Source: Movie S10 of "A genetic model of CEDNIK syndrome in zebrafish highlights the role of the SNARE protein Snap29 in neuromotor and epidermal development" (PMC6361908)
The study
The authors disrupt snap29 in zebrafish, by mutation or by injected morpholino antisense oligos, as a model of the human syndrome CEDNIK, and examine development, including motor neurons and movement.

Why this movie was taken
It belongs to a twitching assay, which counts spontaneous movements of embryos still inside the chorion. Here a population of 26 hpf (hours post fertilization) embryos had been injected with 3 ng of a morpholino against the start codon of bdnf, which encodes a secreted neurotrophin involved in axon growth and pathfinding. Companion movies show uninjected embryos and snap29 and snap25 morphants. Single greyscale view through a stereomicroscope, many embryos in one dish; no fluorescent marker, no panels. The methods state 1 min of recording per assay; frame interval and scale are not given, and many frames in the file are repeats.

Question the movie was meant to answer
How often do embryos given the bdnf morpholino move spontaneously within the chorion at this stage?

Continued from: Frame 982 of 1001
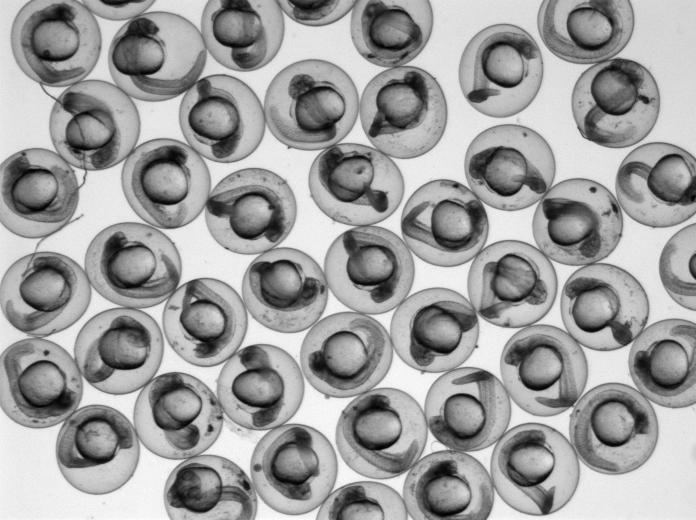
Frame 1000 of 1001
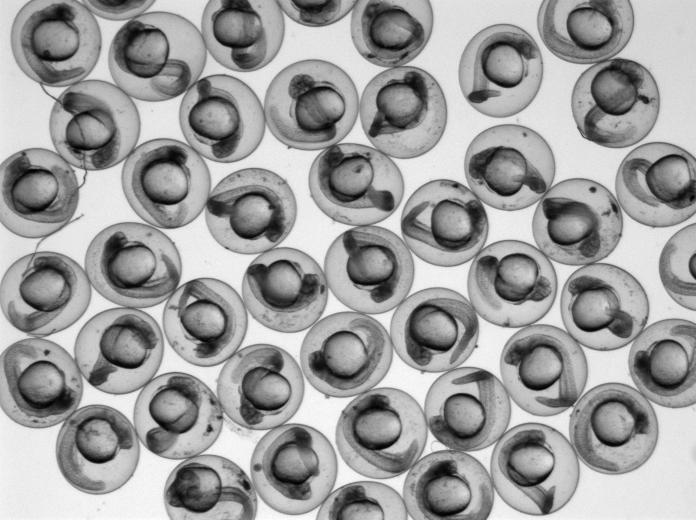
Spinal circuits in about a quarter of the clutch are still firing as the recording ends. Near the lower edge, one embryo unfolds its tail within the first sampled moments and then keeps it along the chorion, probably relaxing after an earlier coil. The speckled embryo nearby turns over in stages, sweeping its tail beneath the yolk to the other side. Its touching neighbour stays still until the last two sampled moments, then rolls and swings its own tail around.

That order leaves touch between chorions possible, but two other embryos touching that neighbour stay motionless, so independent rhythms still fit better. At the dish edge, an embryo shifts its body and tail and is already returning toward its starting pose as the recording stops.

The presumed bdnf morphants therefore keep coiling throughout, so knockdown has not silenced the path from spinal rhythm to muscle. The striking feature is how unequally they do it: about a quarter of the clutch has not coiled detectably since the recording began, while others have coiled ten or more times. Whether bdnf loss causes that spread needs stage-matched uninjected embryos with knockdown confirmed.

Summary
Each embryo carries its own motor circuit. In zebrafish of this age, pacemaker-like spinal neurons excite motor neurons in bursts, trunk muscle on one side shortens, and the tail coils and relaxes. No clock is shown. If the 1001 frames span the stated minute, a typical movement of 12 to 16 frames lasts just under a second, close to the roughly 1 s reported for a single coil (PMC3525839).

At frame 1, about forty-five embryos lie with tails along the chorion or yolk. By frame 79, just over two-fifths have moved, and the tail loop seen at the start has opened. Between about 30 and 45 per cent move in every later stretch, and the number of new movements does not fall from the first fifth of the recording to the last. Some coils reverse promptly (frames 322 to 370), while others leave the embryo turned, probably resting where the burst left it. One circuit fires four coils at an even spacing (frames 559 to 661), and a few embryos wake after half a recording or more of near-silence (frames 499 and 761). Staggered onsets, and still embryos among movers, favour independent rhythms. The presumed bdnf morphants therefore retain working output from spinal cord to muscle.

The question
The movie does give a count. In 42 embryos well in view, bouts of movement averaged about 7 per embryo over the recording, with a median of 6 and a range from 0 to 23. Ten never coiled detectably and five moved only once, while thirteen coiled ten or more times; the busiest quarter made almost two-thirds of all movements. These are approximate: successive coils can merge into one bout, and faint ones or coils hidden by the embryo's orientation are missed.

The companion uninjected movie for this experiment (S9), counted the same way, gave about 4.5 per embryo in 42 embryos, from 2 to 9, with none silent. A second uninjected dish from another experiment (S3), filmed at lower magnification, gave about 7.5, again with none silent. The morphant average therefore lies between two control dishes and is not evidence of reduced twitching. What differs from both is the spread, especially the silent embryos. One dish per condition, uncertain stage matching and no proof of knockdown leave cause open.

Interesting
1. The clutch splits into silent and very active embryos, which neither uninjected dish does. Uneven morpholino dose, delayed development, or a real effect of bdnf loss on whether the circuit is engaged could explain it. I am confident of the split, not its cause. Check that silent embryos are alive and respond to touch, stage them, and compare several control dishes and bdnf mutants.

2. Many embryos sometimes move within a few frames (around frames 499 and 885), but shuffling each embryo's timing produces clusters as large. Touching neighbours coincide slightly more often than chance within six frames, and not over wider windows. Touch passed between chorions is therefore at most a minor trigger here. Test with isolated embryos, or by nudging one chorion beside another.

3. One embryo folds its tail within 4 to 8 frames but takes 18 to 32 to swing halfway back, in seven measured coils including that by frame 928, while some neighbours usually need 6 to 12. Passive unbending in a tight chorion, or a weaker second burst, could cause this. I am confident that it recurs, not why. High-speed video with motor nerve or muscle recording would separate these explanations.

